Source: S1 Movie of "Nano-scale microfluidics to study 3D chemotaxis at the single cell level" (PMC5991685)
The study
The authors build an automated PDMS microfluidic chip whose small migration chambers (1700 x 230 µm, up to 28 µm high) can be filled with a collagen gel, and use it to follow mouse dendritic cells moving on a 2D surface or in 3D, with or without a gradient of the chemokine CCL19.

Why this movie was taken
It is part of the basic description of how the chambers are prepared. Cooled, acidic bovine collagen I solution is neutralised, loaded into the chip and left for an hour under culture conditions (37°C). A rabbit anti-collagen I antibody and an AF647 anti-rabbit secondary antibody were mixed directly into the collagen solution before loading, so the single grey fluorescence channel reports labelled collagen. The paper does not say whether cells are present in this recording, nor which collagen concentration was used. Single panel; one image every 2 min for 1 h, with the clock printed at top right (0 to 60 min). Scale bar 50 µm.

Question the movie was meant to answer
Does the distribution of labelled collagen in the chamber change over the hour after loading, and if so, when and how?

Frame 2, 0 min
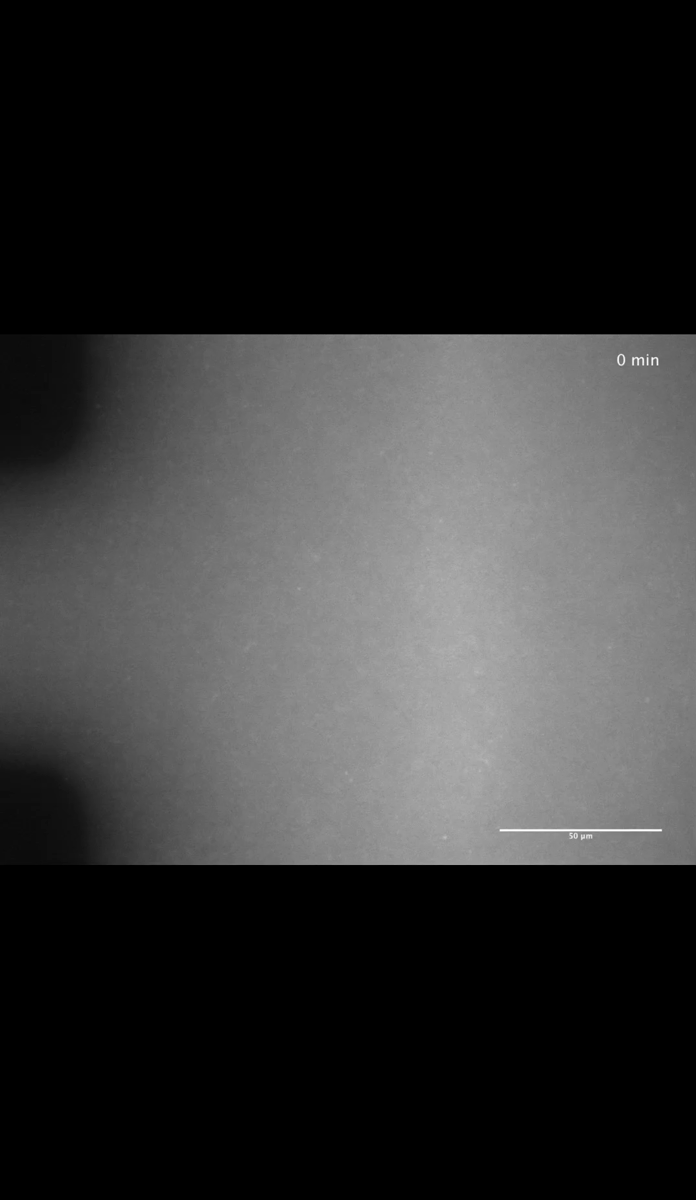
The system here is collagen I outside any cell: rod-like triple helices, about 300 nm long and 1.5 nm wide, that stay soluble in cold acid. From other work, neutralising and warming them lets them pack side by side in a staggered register, driven largely by release of ordered water. Assembly typically runs through a nucleation lag, rapid fibril growth and a plateau, ending in an entangled network. This is the fibrous scaffold that dendritic cells would later squeeze through as they follow CCL19. The movie asks whether, and when, dispersed collagen becomes fibres inside this confined chamber.

At 0 min the collagen is still mostly dispersed: labelled signal fills the chamber and the opening between two unlabelled blocks, probably PDMS walls, as an almost featureless haze. The close-up shows only faint specks and short wisps, with no continuous fibres or dark pores. The specks could be early fibril nuclei, undissolved collagen or antibody aggregates. Single helices and thin fibrils lie below optical resolution, and unbound antibody would add to the haze, so assembly may already have begun unseen. The broad brightness gradient may reflect illumination or chamber depth, so it is weak evidence for uneven collagen. No cell is recognisable.

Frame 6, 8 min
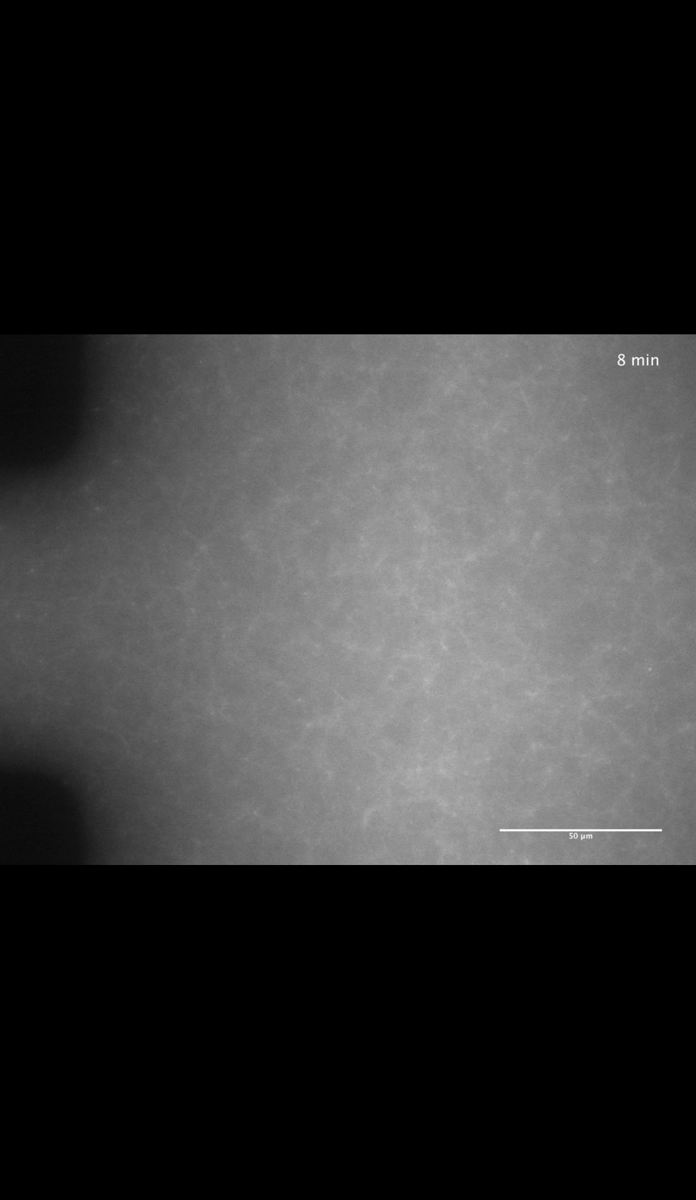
Collagen is now leaving the dispersed pool and assembling into fibrils, so the lag phase is giving way to growth. Up to about 4 min the labelled collagen stays nearly uniform. A faint mottling emerges by 6 min, and by 8 min fine wisps and short, branching strands form a loose web with slightly dimmer gaps. Several brighter patches keep their positions from 6 to 8 min, whereas the early specks cannot be followed between frames, as expected of particles still free to diffuse. The material is probably becoming mechanically linked, as expected near gelation.

Fibrils appear at many sites across the open chamber and not as a front spreading from the walls, which suggests nucleation in the bulk solution. They are less developed beside the walls and in the opening between them than in the middle of the chamber, so the walls do not appear to promote assembly. Underneath, helices are probably adding to existing nuclei faster than new ones form. Bivalent antibodies might help bundle fibrils, but clumping alone would less readily give strands. A small focus change could sharpen the texture. The strong remaining haze fits unassembled collagen, free antibody and out-of-focus fibrils, so assembly looks incomplete.

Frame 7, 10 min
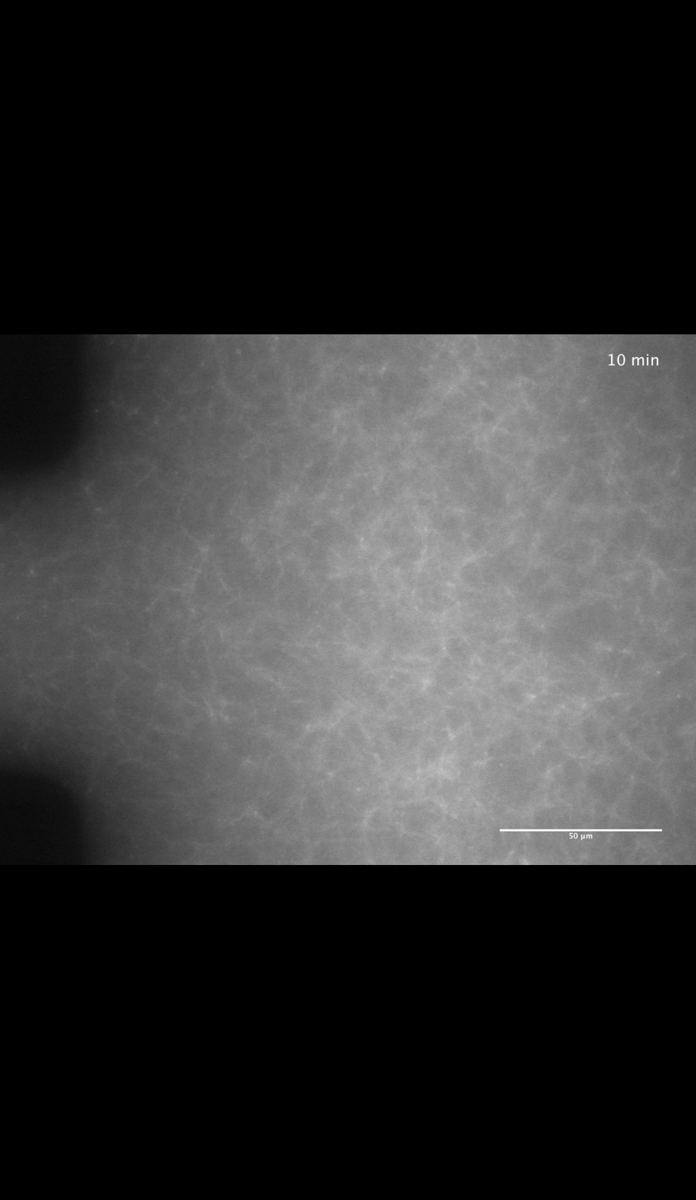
Collagen fibrils are in their rapid growth phase: within two minutes the loose wisps have become a denser, branching mesh with longer strands and more distinct dim gaps. Several bright patches and one curved strand from 8 min stay in place while new strands appear around and between them. This supports the earlier idea of a mechanically linked network, since freely floating fibrils should drift.

The strands gain about 4% in signal while the gaps lose about 2%, and the chamber as a whole changes by less than 1%. Labelled collagen is therefore being redistributed locally from solution into fibrils, with little sign of more entering the chamber. Underneath, helices are probably adding to fibril tips and sides, while neighbouring fibrils bundle and entangle, thickening them enough to see. Antibody carried onto the fibrils would sharpen them further, and a slight focus change could contribute.

The mesh also strengthens in the opening and beside the walls, but there it still trails the middle of the chamber, where contrast has risen further. The gaps, roughly 5–15 µm across, overlie blurred fibrils at other depths, so they are not yet a measure of the pores a dendritic cell would meet.

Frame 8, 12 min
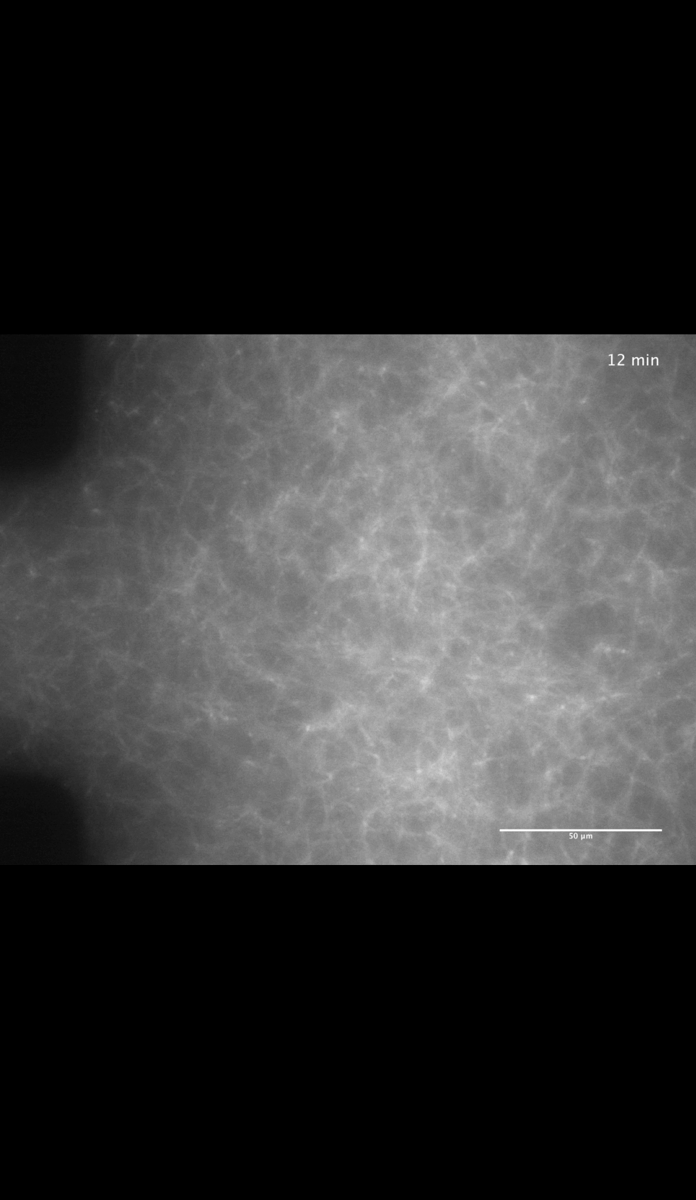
Collagen fibrils are growing at their fastest so far, now mostly by reinforcing the network already laid down. Strands and junctions faint at 10 min are brighter and more continuous at 12 min, while the gaps between them lose signal, as expected if fibrils draw collagen from the solution around them. The bright junctions hold their positions, so the mesh is neither drifting nor contracting appreciably. Helices and thin fibrils are probably docking onto existing fibrils, while neighbouring fibrils bundle at crossings; bound antibody would sharpen both.

One elongated gap, about 28 by 15 µm, deepens in the open chamber away from the walls. Its deficit relative to the surrounding mesh was absent up to 4 min, about 3% at 8 min and 6% at 10 min, and is now about 11%. A gap that emerges together with the fibrils suits local collagen depletion or sparse nucleation better than an unlabelled cell, which should have excluded label from the start, though out-of-focus haze could have hidden one.

Fibrils also become clearer beside the walls and in the opening, where the mesh now roughly matches what the middle of the chamber had two minutes ago. The contrast gain shows no plateau yet, and the remaining haze still mixes soluble collagen, free antibody and fibrils at other depths.

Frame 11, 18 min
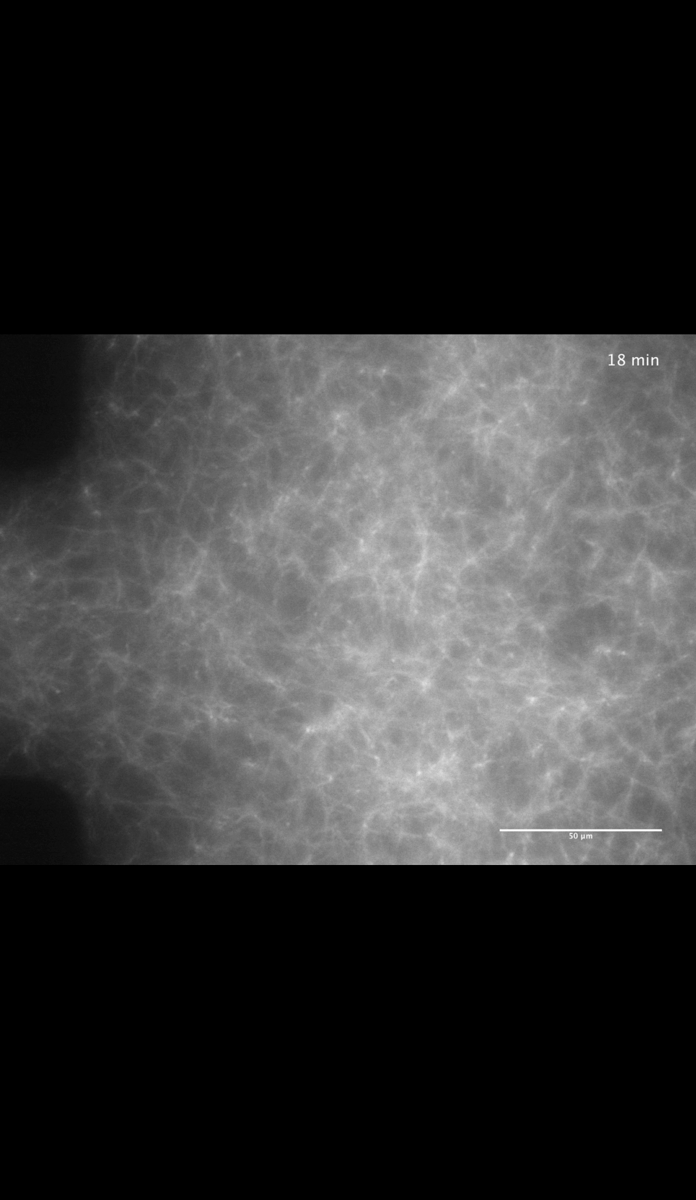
Collagen assembly is slowing, with the visible network approaching a plateau. Most of the change from 12 min comes by about 14–16 min, as faint strands become continuous and gaps darken; between 16 and 18 min the mesh barely differs. The late gain is clearest near the walls and in the opening between them, where haze resolves into crossing fibrils. These regions trailed the middle of the chamber by about one to two minutes and have now caught up. Slightly slower warming, less collagen or the nearby surfaces could delay assembly there, although a small focus change could also sharpen them.

The bright junctions, bundles and the large gap noted earlier keep their shapes and relative positions. Fibril growth has therefore filled in an architecture largely set by about 12 min, without measurable contraction or pulling away from the walls.

Underneath, the soluble helix pool is probably running low, leaving fewer to dock onto fibrils. Saturated antibody binding could also flatten the signal, and a gel can keep stiffening after visible assembly slows. The remaining haze therefore cannot show how much collagen is still soluble.

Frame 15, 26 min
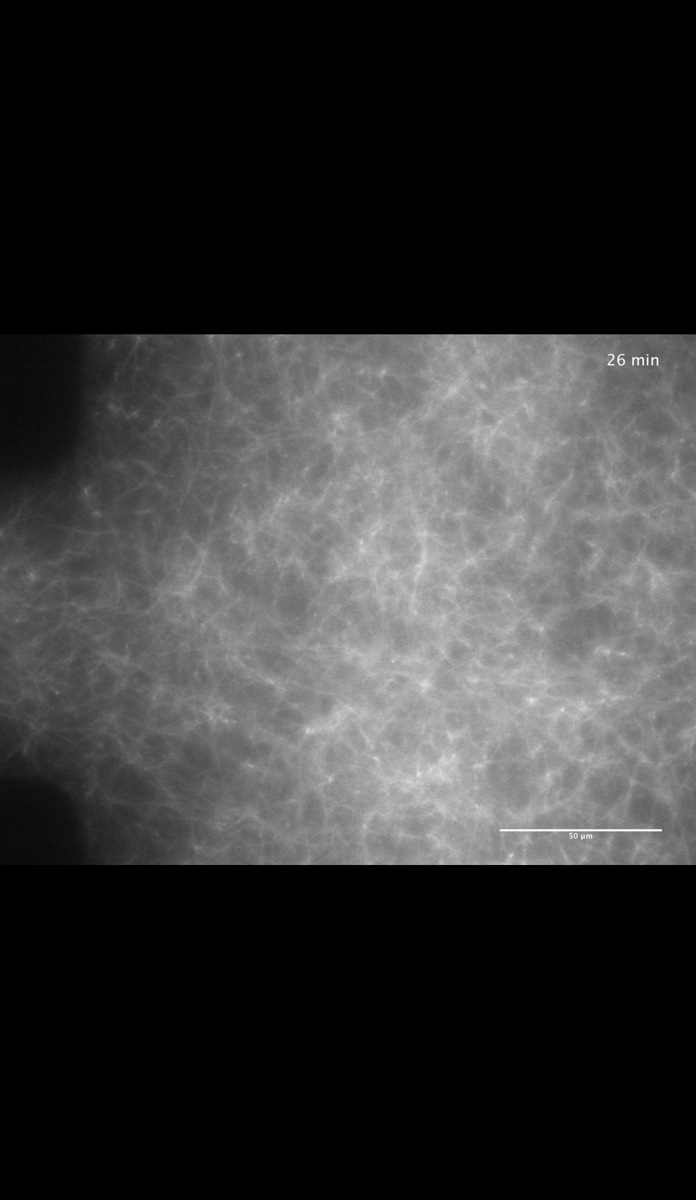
The collagen network has reached its visible plateau, and from 18 to 26 min it essentially holds still. The same strands, bright junctions and large gap persist, with no clear new fibrils, coarsening, contraction or detachment from the walls. This supports the earlier reading that assembly was finishing by about 16–18 min.

Most collagen able to assemble under these conditions has probably joined fibrils. The contrast between strands and gaps still creeps up by about 2%, without altering the pattern, so a few helices, or a little more antibody, may still be docking onto existing fibrils. The fibrils keep their places because they are entangled with one another and probably also held at the chamber surfaces. With no recognisable cell pulling on them, nothing visible is remodelling the mesh.

The total labelled signal stays constant to within about half a percent, so there is no sign of collagen being lost, entering the chamber or bleaching appreciably. A stable pattern does not show that the gel has stopped stiffening.

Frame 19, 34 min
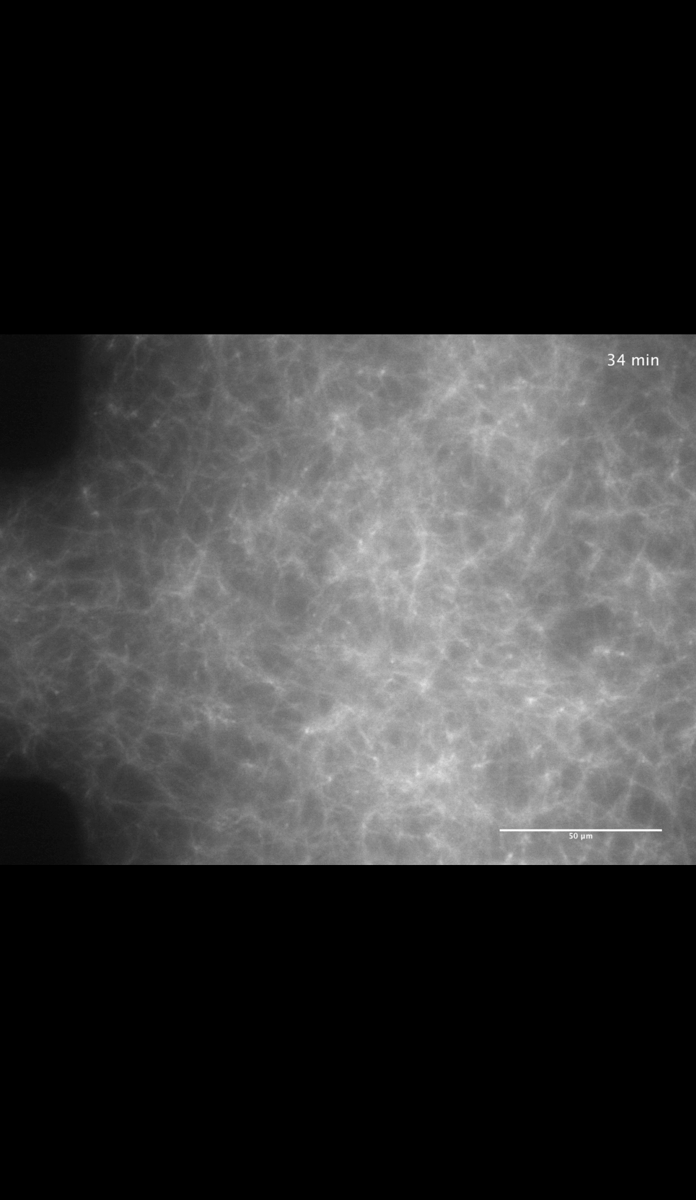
The collagen network stays at its plateau: from 26 to 34 min the same strands, junctions and bundles keep their positions, with no clear new fibrils, coarsening or detachment from the walls. The mesh has now held this architecture for about 16 min, so assembly has probably used up most of the collagen able to join fibrils. Any continuing exchange of helices or tightening of fibril contacts is too small to see here.

The large gap also keeps its outline and does not fill in, as expected if too little soluble collagen remains to build visible fibrils there. In the study's companion recording of stained collagen, a migrating dendritic cell covers about three cell diameters in half an hour, so it would shift by most of its own diameter in this interval. The gap's stillness therefore further weakens the idea that it is an active cell. A resting or dead one is not excluded, since a rounded cell in that recording stays in place. Nothing visibly pulls on or remodels the scaffold, but its stiffness could still be changing.

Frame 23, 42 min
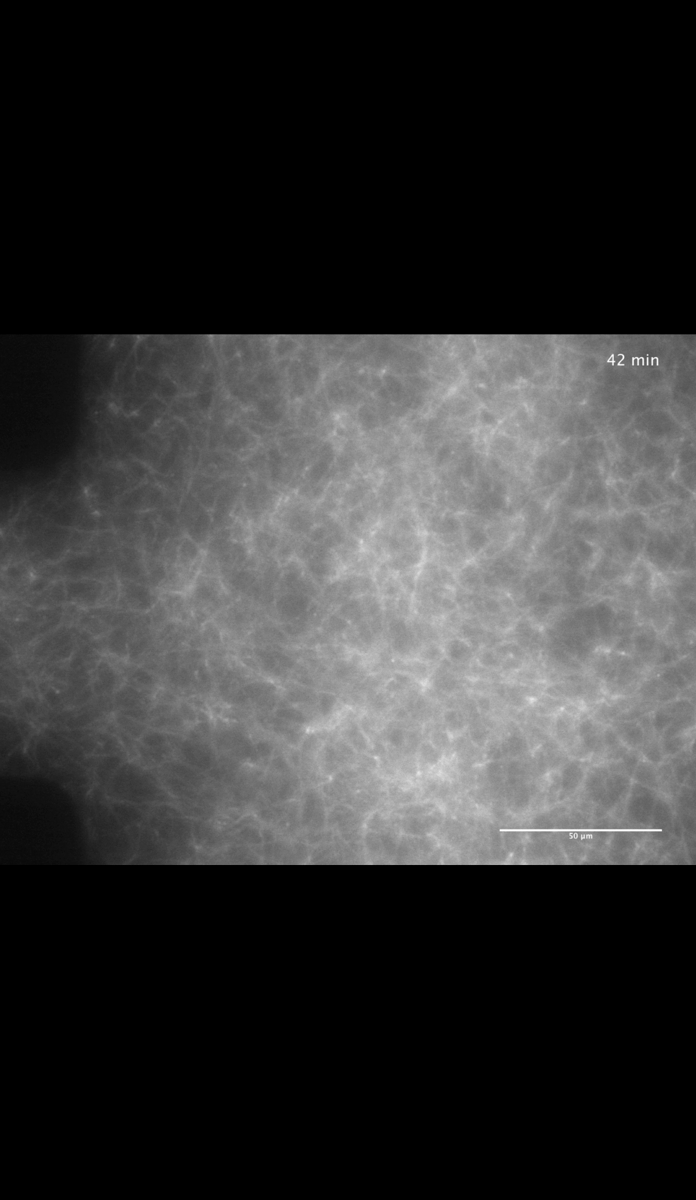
The collagen network does not visibly change from 34 to 42 min: the same strands, junctions and large gap persist, with no new fibrils, contraction or detachment from the walls. The architecture has now held for about 24 min, so visible redistribution of the labelled collagen was confined to roughly the first 16–18 min of the hour.

The continued stillness also argues against appreciable drying or bulk flow, either of which would probably shrink or shear so soft a gel. Entanglement and probable anchorage to the chamber surfaces are enough to hold the fibrils without any cell acting on them. The total labelled signal is steady, so neither fibril loss nor appreciable bleaching is apparent. Molecular exchange and stiffening could continue below what this signal can report.

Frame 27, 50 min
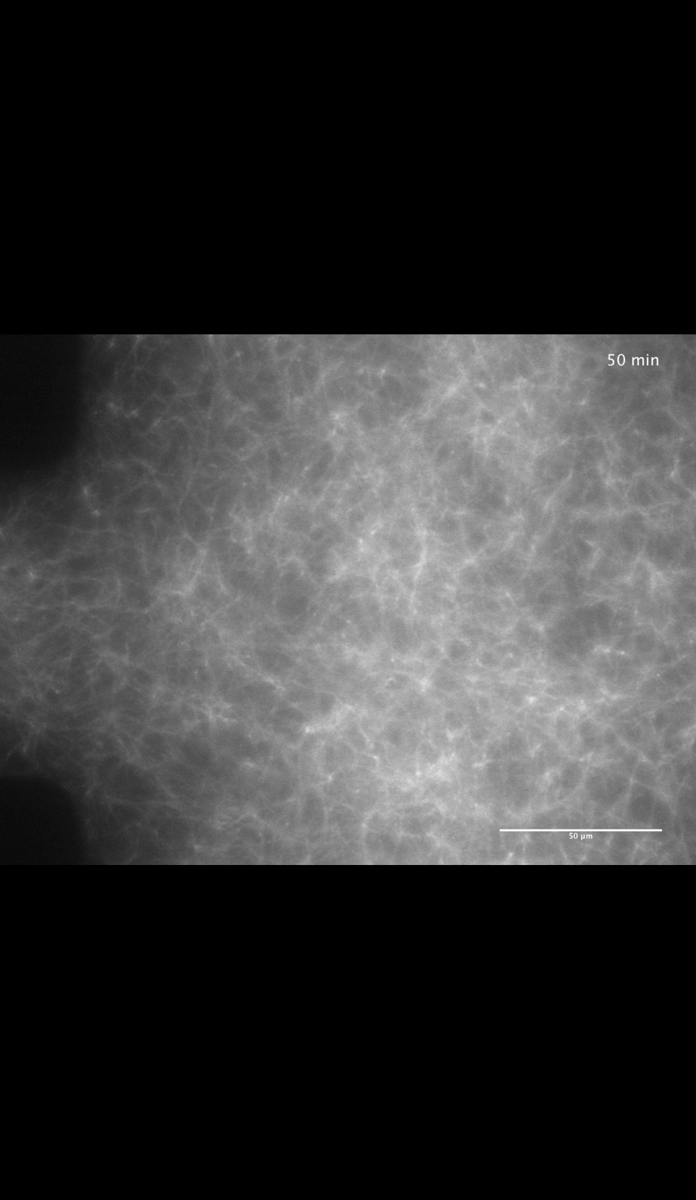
The collagen network does not visibly change from 42 to 50 min: its strands, junctions and large gap persist, and the mesh still reaches the walls without contracting or pulling away. The plateau has now lasted about 32 min, roughly twice as long as the visible assembly. Over those 32 min strand-to-gap contrast has crept up by only about 4%, with the pattern unchanged. That would suit slow late docking of helices or antibody onto existing fibrils, but it is too small to rule out a slight focus change.

For the experiment, this suggests that the hour at 37°C leaves a wide margin beyond visible fibril formation. A dendritic cell placed in such a gel would probably meet a settled scaffold, so later fibre displacement could more reasonably be attributed to the cell than to ongoing assembly. That applies to fibre architecture only, since this signal does not report stiffness or the finest fibrils.

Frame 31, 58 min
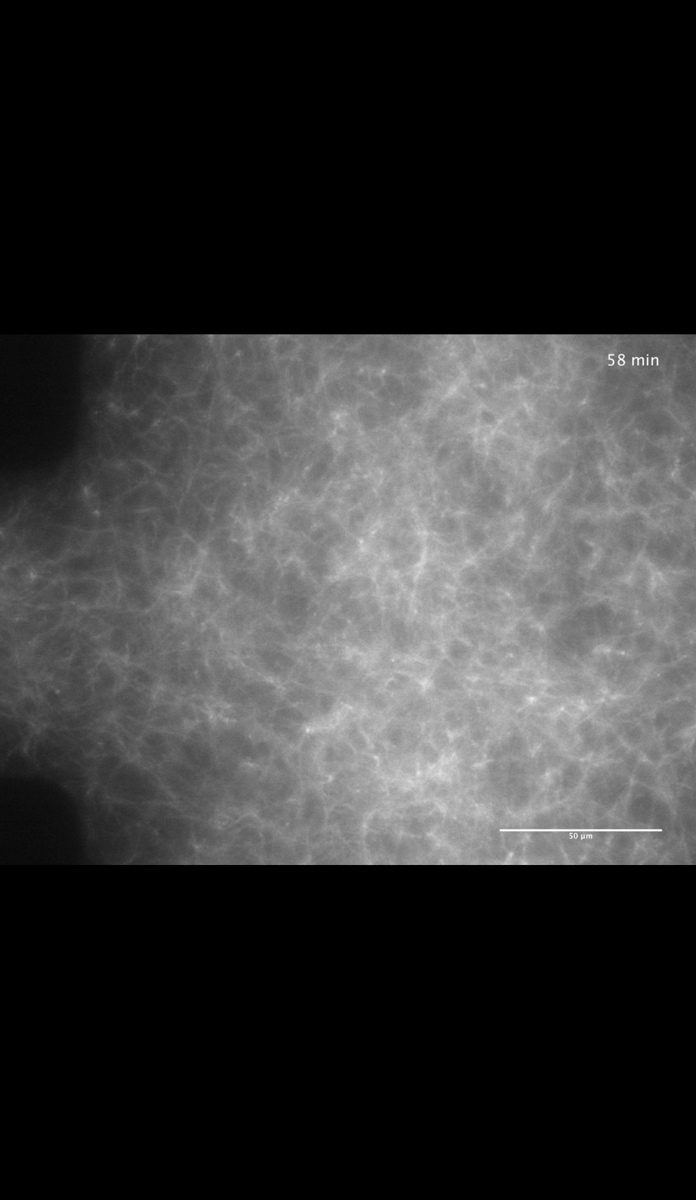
The collagen network does not visibly change from 50 to 58 min. The same strands, junctions, large gap and smaller gaps persist equally sharp and in the same places, and the mesh still reaches the walls.

The plateau has now lasted about 40 min, so the movie's answer is that labelled collagen redistributes early, mainly between about 6 and 16 min, then stays put. The network is probably kinetically trapped: once fibrils entangle and soluble helices run low, strands can neither slide apart nor fill the sparse regions. Local differences in early nucleation and bundling would then be preserved as dense patches and open gaps. A dendritic cell entering such a gel would probably meet this uneven mesh, although the blurred depth here prevents reading true pore sizes.

